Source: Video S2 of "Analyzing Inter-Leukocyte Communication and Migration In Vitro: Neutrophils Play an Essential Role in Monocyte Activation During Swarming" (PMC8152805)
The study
The authors place human white blood cells on fibronectin-coated glass carrying an array of Staphylococcus aureus bioparticle clusters (printed spots 30 µm wide, 500 µm apart), and track how different leukocyte types move and communicate.

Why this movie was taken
It is the perturbed condition. Mixed peripheral blood leukocytes, after red cell lysis, were given 100 nM leukotriene B4 (LTB4, a neutrophil chemoattractant) throughout the medium just before imaging. Yellow: bioparticle target (top right corner). Cyan: nuclei (Hoechst). Red: cytoplasm (CellTracker Green, recoloured). Track lines: green for cells classified as myeloid, purple for lymphoid, based on the cytoplasm-to-nucleus stain ratio. Single panel, 37°C. Printed clock runs from 0:00:00 to about 2:00:18; scale bar 20 µm.

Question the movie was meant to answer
With LTB4 added to the medium, how do myeloid and lymphoid cells move relative to the bioparticle target over time, and does their distribution change?

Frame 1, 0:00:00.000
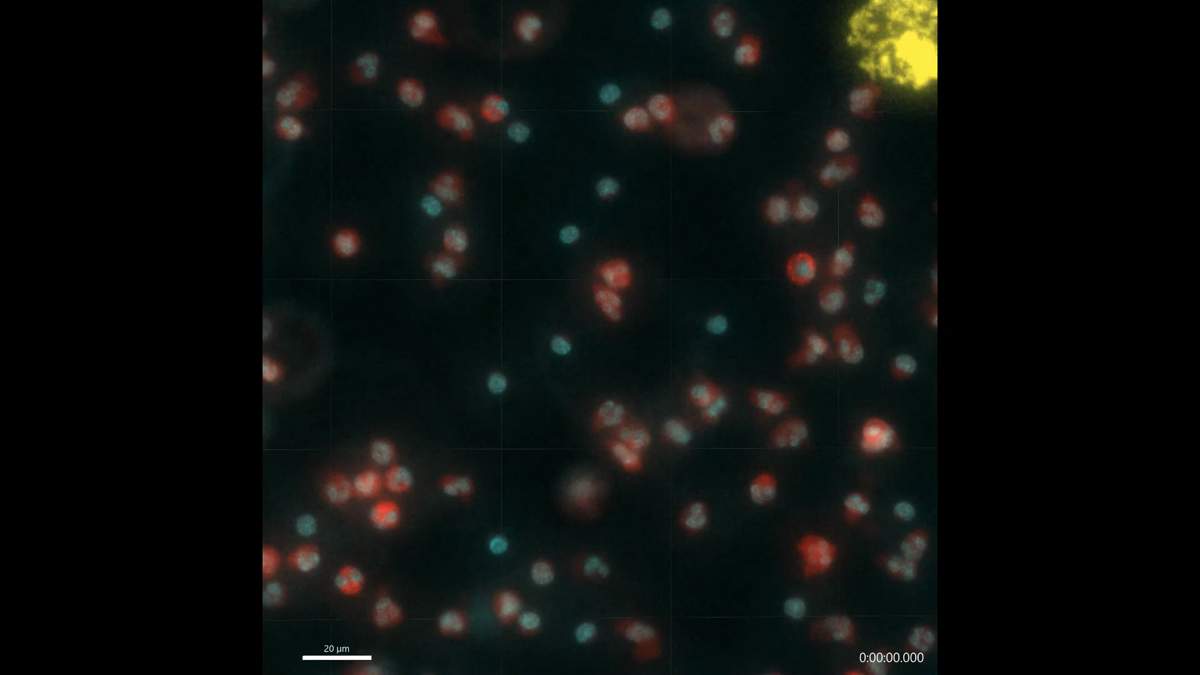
This is a mixed population of human blood leukocytes settled on fibronectin, sharing the surface with one cluster of *S. aureus* bioparticles. Most cells hold abundant CellTracker in their cytoplasm, and many have lobed Hoechst-stained nuclei, as expected of neutrophils, probably with some monocytes among them. A minority have small, compact, round nuclei and almost no visible cytoplasm, which fits lymphocytes.

In other work, neutrophils that meet such a target release LTB4. Neighbours sense the gradient through the receptor BLT1, polarise their actin, crawl inward and release more LTB4, so recruitment amplifies itself into a swarm. Here LTB4 is already everywhere at 100 nM, probably enough to near-saturate BLT1. It could stimulate crawling while hiding the gradient that gives direction, and the movie tests whether myeloid cells still find the target and whether lymphoid cells respond at all.

At time zero no swarm exists: myeloid cells are scattered across the field, some in small groups, with only one lying right at the cluster's edge. Many are still rounded, but several are elongated, with cytoplasm extended to one side of the nucleus, so they may already be spreading or polarising. LTB4 or fibronectin adhesion could cause this, and a single frame cannot show movement.

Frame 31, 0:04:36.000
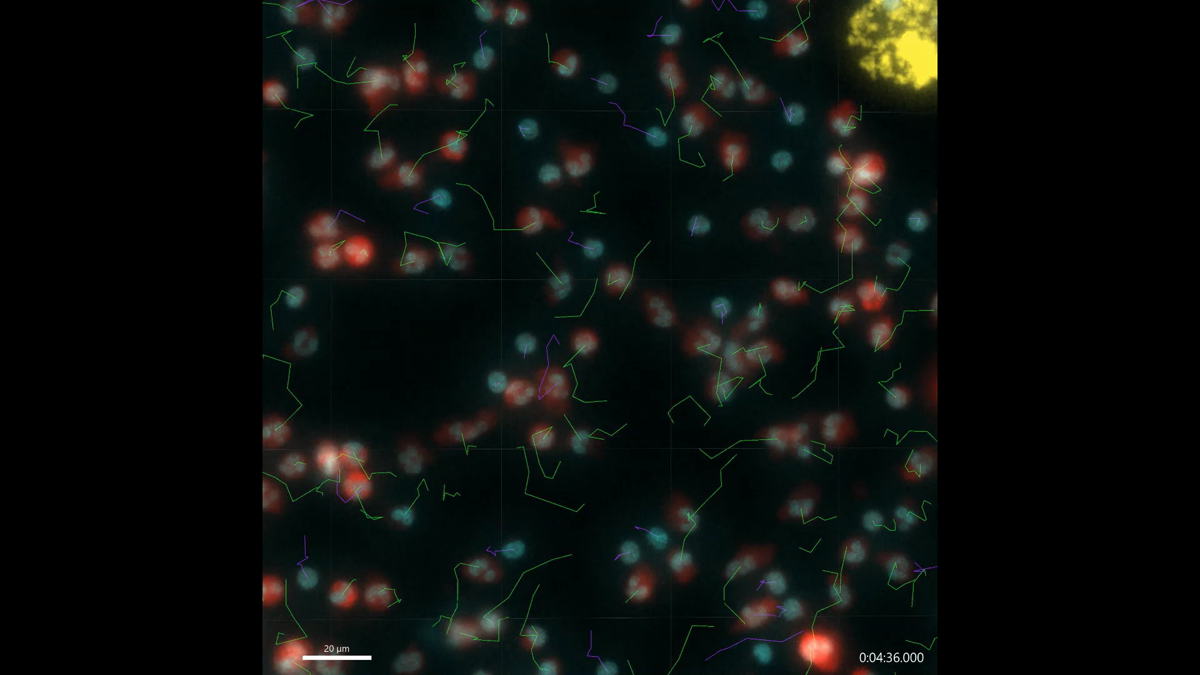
Within five minutes the myeloid cells have begun crawling, but without a shared heading. Their tracks bend, reverse and point in many directions, the longest covering roughly 30 µm, and many cells carry cytoplasm drawn out to one side of the nucleus, as in a polarised leukocyte. This fits chemokinesis: uniform LTB4 probably drives actin-based motility through BLT1 while giving no direction. Fibronectin adhesion and warming could contribute, and only the untreated movie can separate them.

The target has not gathered a swarm. Myeloid cells line up below it, but several were already there at the start. Others crowd together away from it, right of centre, perhaps through chance contact or local signals between neighbours.

Most lymphoid cells make only short, jittery displacements, suggesting weak adhesion or little response. A few longer lymphoid tracks could be drift or misclassification. Cell numbers have risen, and blurred cells coming into focus suggest that leukocytes are still settling, so local density is not yet a measure of recruitment.

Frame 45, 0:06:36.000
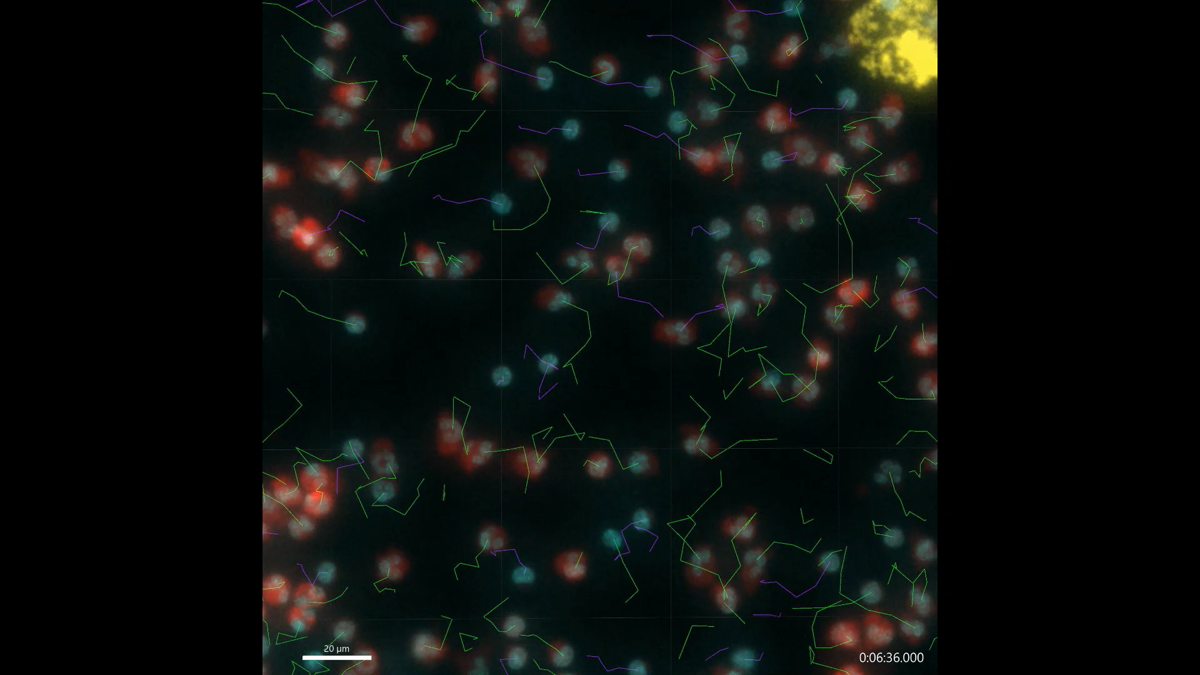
The myeloid cells keep crawling without steering toward the target. Contacts between them form and break within a minute or two: the line below the bioparticles bunches up and then loosens, and the crowd right of centre largely disperses, so it was probably chance contact rather than the start of a swarm. One polarised cell left of centre travels over 10 µm, then turns back. This is what chemokinesis would look like if saturating LTB4 blinded BLT1 to local gradients. It is still early, though, and the target may not yet be releasing a strong signal. A tight group persists at the lower left, far from the target.

The earlier description of lymphoid cells as mostly jittery no longer holds. Several in the upper half move about 12–20 µm along nearly parallel paths while myeloid neighbours head elsewhere. They remain round and compact, so passive drift of weakly attached cells is more likely than chemotaxis. Lymphoid cells lower down do not share this heading.

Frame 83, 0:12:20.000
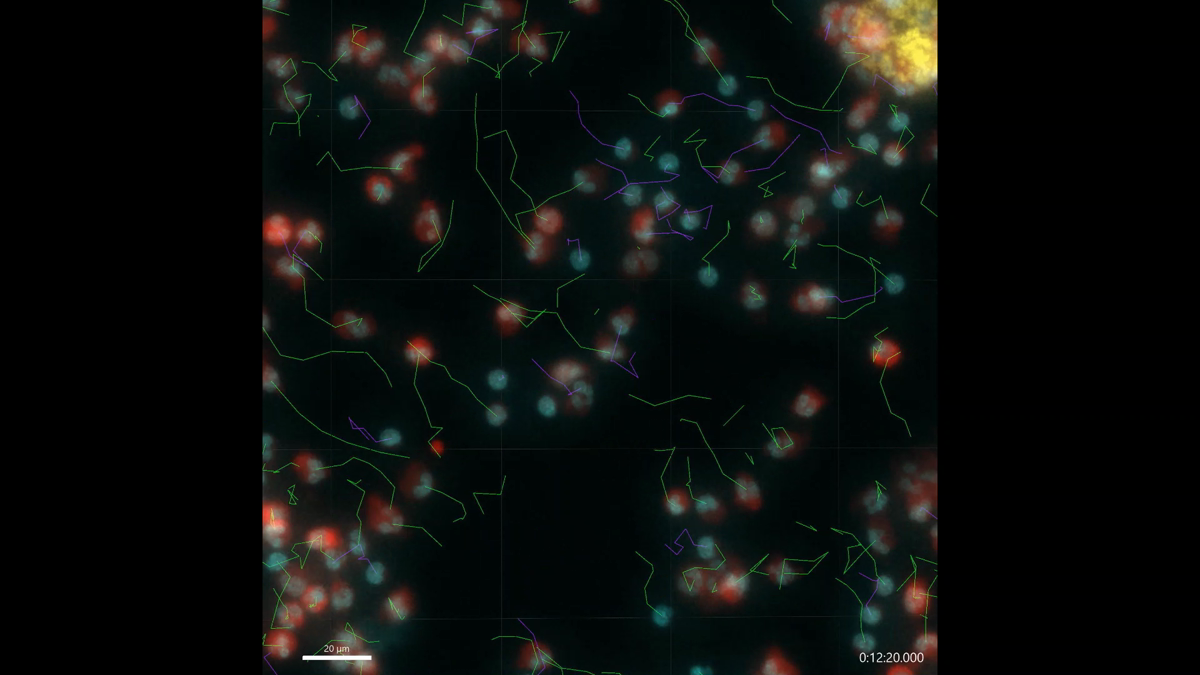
Myeloid cells have now begun to collect on the target, so uniform LTB4 has not prevented local accumulation. The first arrive at its left flank by about 8:30, overlap the bioparticles by 9:47, and by 12:20 form a small cluster covering much of that side. Contact probably triggers adhesion and attempted phagocytosis, but the overlap does not show uptake. Cells could be held there after chance encounters, or drawn in by short-range cues that BLT1 saturation does not mask, such as bacterial products, complement fragments or CXCL8.

Farther away, steering remains weak. One polarised cell in the left half travels down and across, then doubles back, and the tight group at the left edge compacts around 9:47 before loosening. This favours chance capture or short-range guidance over a field-wide swarm.

Lymphoid cells have not joined the cluster in any obvious way. The upper ones lose their shared heading and some loop back, while one near the centre barely moves, so steady drift alone no longer explains their motion.

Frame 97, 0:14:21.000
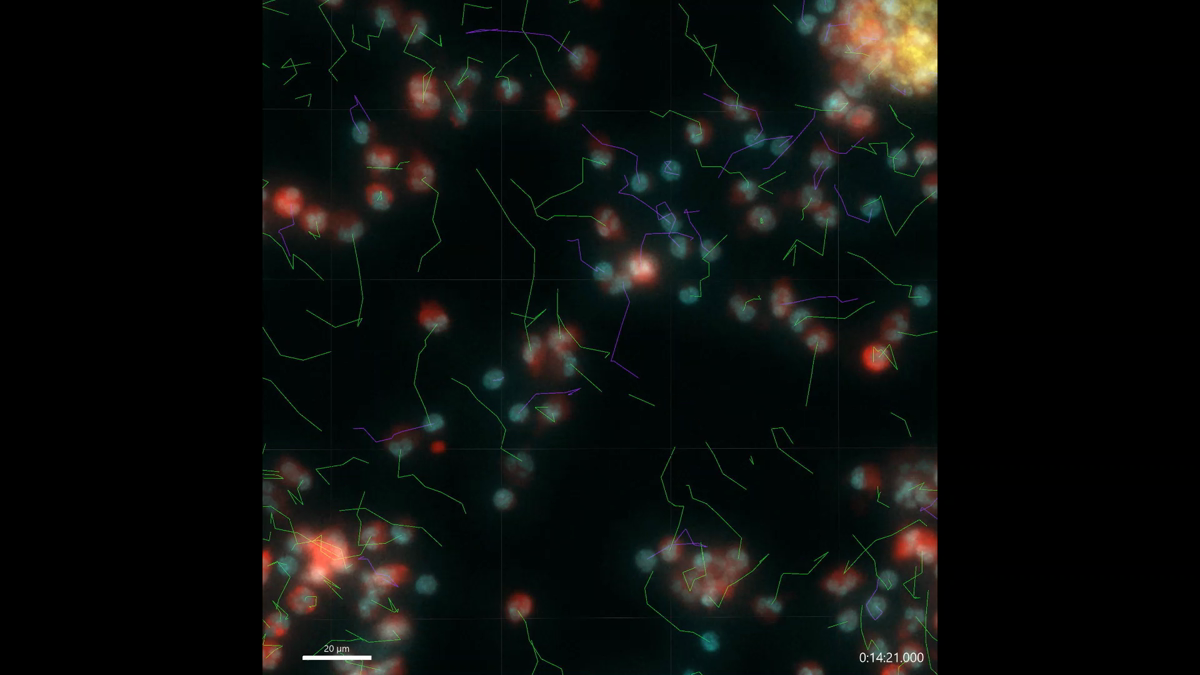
Myeloid cells are now clumping with one another as well as on the target. In the lower centre, three scattered cells crawl up to about 20 µm in two minutes to join a loose group, packing it into a rosette. At the lower left, cells converge into a dense clump whose overlapping CellTracker suggests piling up. Neither clump touches the printed bioparticles. In other work, LTB4 upregulates and activates the β2-integrin Mac-1 and promotes neutrophil-to-neutrophil adhesion, so these are probably aggregates of primed cells, perhaps reinforced by secreted cues. Chance crowding is less convincing than before but not excluded: an upper-left knot tightens by 13:40 and partly loosens by 14:21, and a polarised cell near the lower-left clump crawls away from it.

The target's own cluster also grows, with myeloid cytoplasm covering more of its left side and further cells at its lower edge.

Lymphoid cells stay mostly dispersed. One left of centre moves over 10 µm while another nearby barely shifts, so their motion remains individual.

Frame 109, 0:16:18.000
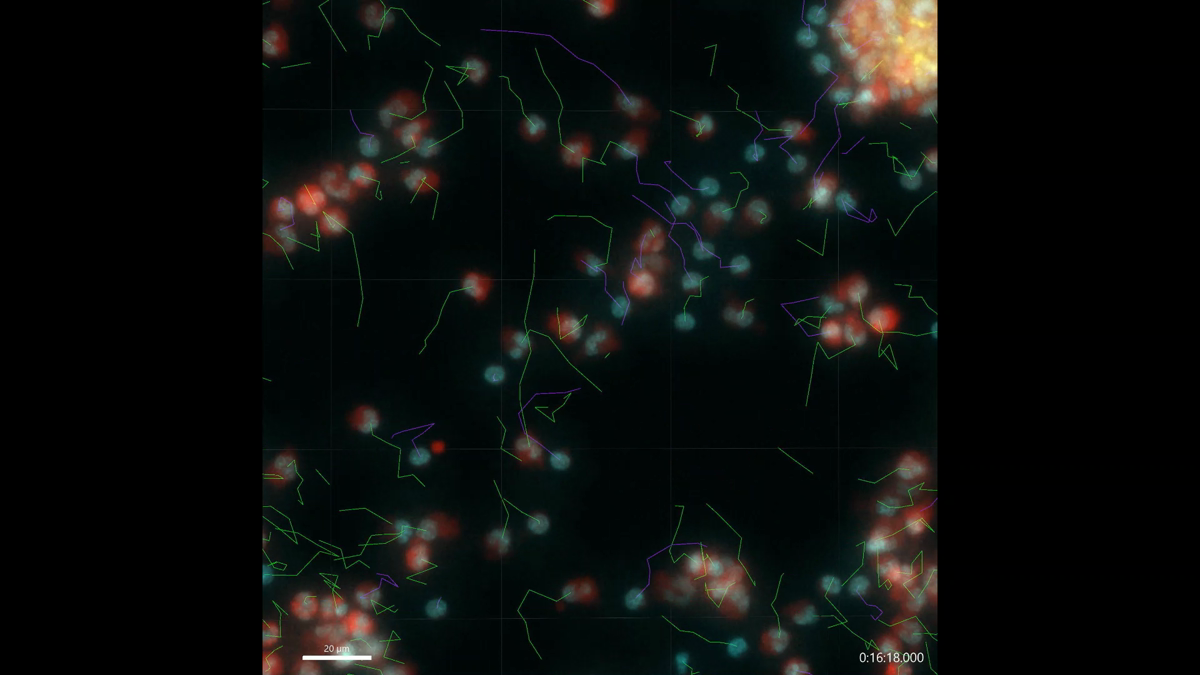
Myeloid cells are consolidating on the target, while contacts elsewhere keep being remodelled. Their cytoplasm now overlaps more of the visible bioparticles, and the cells waiting just below have packed against the lower edge. Adhesion there, possibly with phagocytosis and short-range cues, probably makes capture longer-lasting than chance encounters.

Away from bacteria, a loose chain right of centre has tightened into a compact group of about five cells, and the lower-centre rosette persists. The lower-left pile, however, opens into distinct cells within a minute and regroups lower down, so I made it sound too stable earlier: its contacts are reversible. Primed adhesion combined with continued crawling would explain this.

Many round lymphoid cells in the centre and lower half shift roughly 5–18 µm in a similar direction, not toward the target, while some myeloid neighbours crawl the opposite way. A speck of debris stays fixed, arguing against field movement and reviving passive drift as a contributor. A few compact nuclei now flank the target, but their identity and recruitment are uncertain.

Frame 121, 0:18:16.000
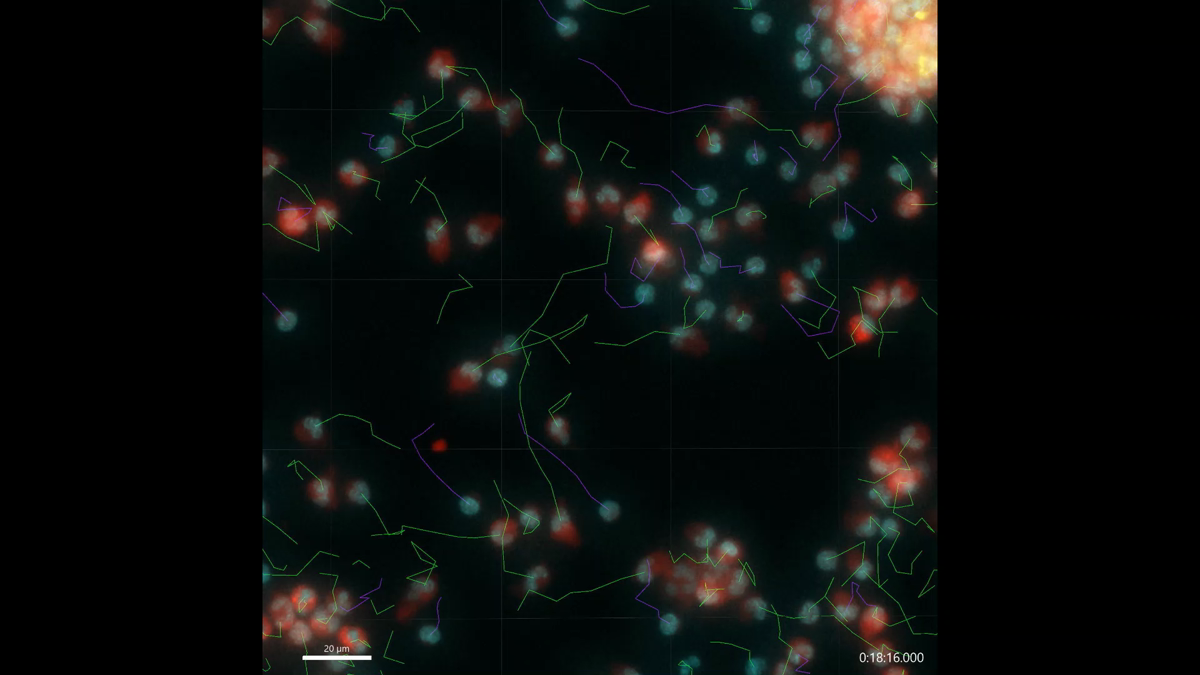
Myeloid cells remain highly motile without a shared heading, yet two sites keep holding them: the target and the lower-centre rosette. On the target, their cytoplasm now masks more of the bioparticle signal, probably as cells pile up or spread over the cluster; engulfment remains unproven. A polarised cell reaches the rosette from its left and stays, consistent with primed adhesion.

Other contacts dissolve. The compact group right of centre, which I treated as consolidating, has come apart, and the central knot has also opened. At lower right, an elongated crowd splits into a tight upper group and looser cells below. Just left of centre, two neighbouring myeloid cells travel roughly 25–30 µm in opposite directions, as chemokinesis predicts.

Two lymphoid cells in the left half move about 20 µm along parallel paths away from the target, while another stays put. Uneven adhesion under weak flow could explain this, but active migration is possible. Compact nuclei still flank the target without clearly joining its cluster.

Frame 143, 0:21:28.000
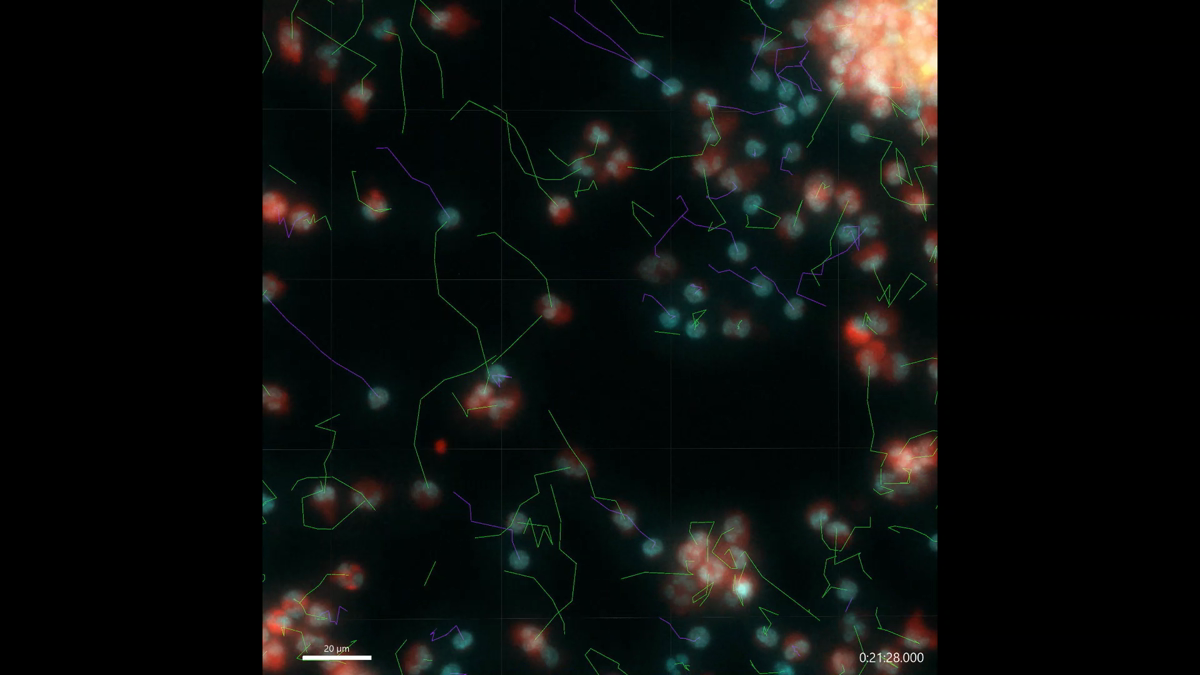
Myeloid cells are now being drawn toward the bacteria, not only held there. Those 45–150 µm away advance about 4 µm/min toward the target on average, moving up against the lymphoid drift, whereas in the preceding minutes they had no net approach. Cues from the young cluster therefore probably reach well beyond its edge despite uniform LTB4. In wounded tissue, too, a primary cluster precedes rapid aggregation (PMC7372224). Overlapping CellTracker at the target is brighter and broader, bioparticle signal is increasingly covered, and cells pack along the lower margin by 20:49.

The bias is partial. One myeloid cell leaves the lower-right group and travels roughly 25–30 µm upward, but another left of centre crawls downward and away. Four cells arriving from the upper left bunch into a trio with one neighbour close by.

The lower-centre rosette persists and shows an intensely Hoechst-bright nucleus from 19:33, seen intermittently. This could be condensed chromatin in a dying cell, whose released signals might help hold neighbours, though overlap or focus could also brighten it.

Several dispersed lymphoid cells move about 15–35 µm along similar paths, not toward the target, while one left of centre stays put. This again suits drift with uneven adhesion. Compact nuclei remain beside the myeloid cluster.

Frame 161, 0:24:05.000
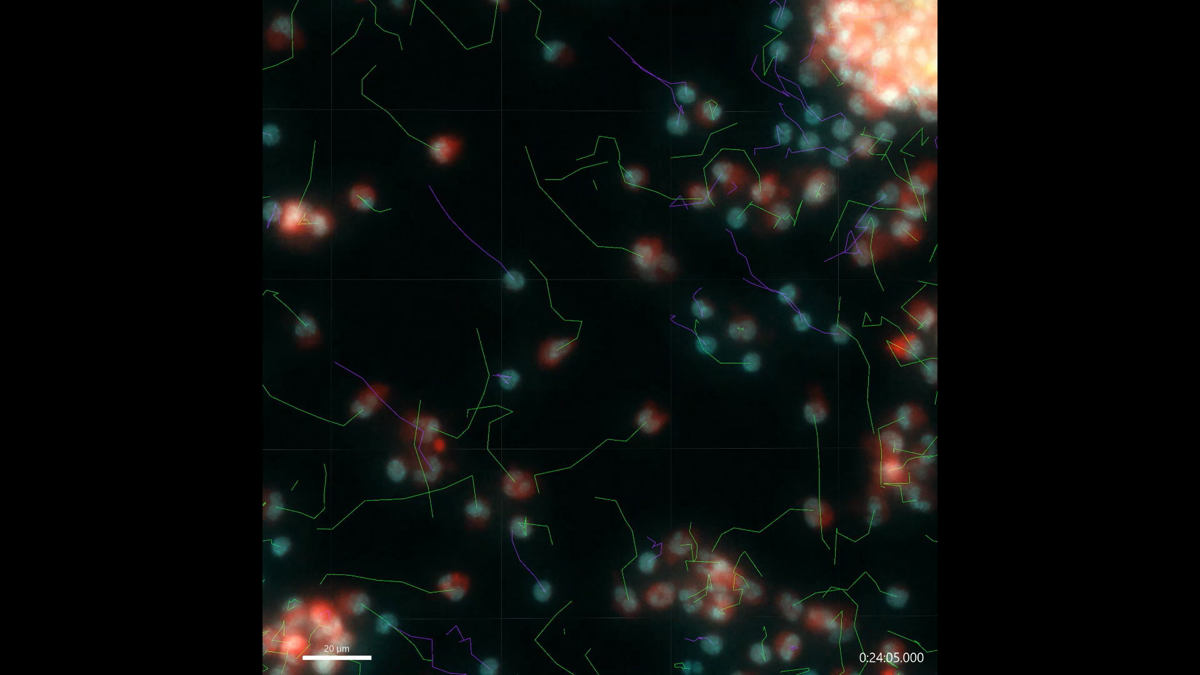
The target now looks like the most durable trap for myeloid cells, because the lower-centre rosette is coming apart. Its core opens by 23:24, and by 24:05 several cells sit separately beside it. The Hoechst-bright nucleus can no longer be picked out from 22:06, which weakens the idea of a dying cell holding neighbours there. The trio left of centre also loosens and its cells crawl to the fixed debris speck, while the lower-left clump repacks. Primed cells probably make adhesions they can readily release, whereas bacterial contact adds longer-lasting retention: at the target, CellTracker and crowded nuclei mask still more bioparticle signal.

Open-field myeloid cells also keep approaching the target, at about 3.5 µm/min on average, although single cells travel about 30 µm upward or down and across. Swarm cues therefore probably bias their crawling rather than dictate it.

Several lymphoid cells shift about 15–25 µm along parallel paths, not toward the target, while one left of centre barely moves, again favouring drift with uneven adhesion. Compact nuclei fringe the target's myeloid mass without visibly entering it.

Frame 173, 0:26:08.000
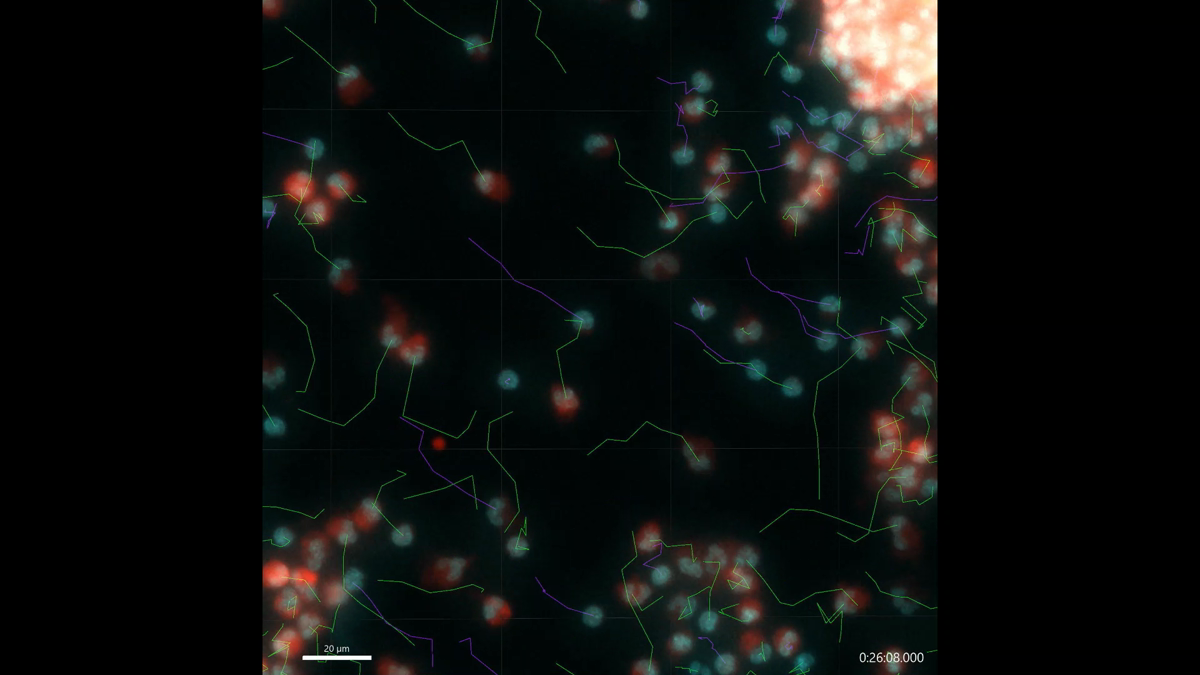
The myeloid cells at the target now form a compact, smoother-edged mass that hides nearly all bioparticle signal. Its CellTracker brightens markedly while its visible outline grows by only about 7%, so cells are probably piling up and adhering to one another as well as being recruited. A few myeloid cells gather below it into a group of about four without merging.

Contacts elsewhere still release. The rosette opens into a loose ring of cells, and the lower-left clump strings out into a chain, joined by a cell from the dispersing debris group. Two others from that group crawl upward side by side for about 20 µm. Across the open field, myeloid cells end these two minutes about 3 µm nearer the target on average, so the bias toward it continues beneath very variable single-cell paths.

Dispersed lymphoid cells again shift about 15–25 µm along parallel paths not leading to the target, while one stays put. One cell tracked as lymphoid carries clear cytoplasm and is probably myeloid, so that label is not always reliable.

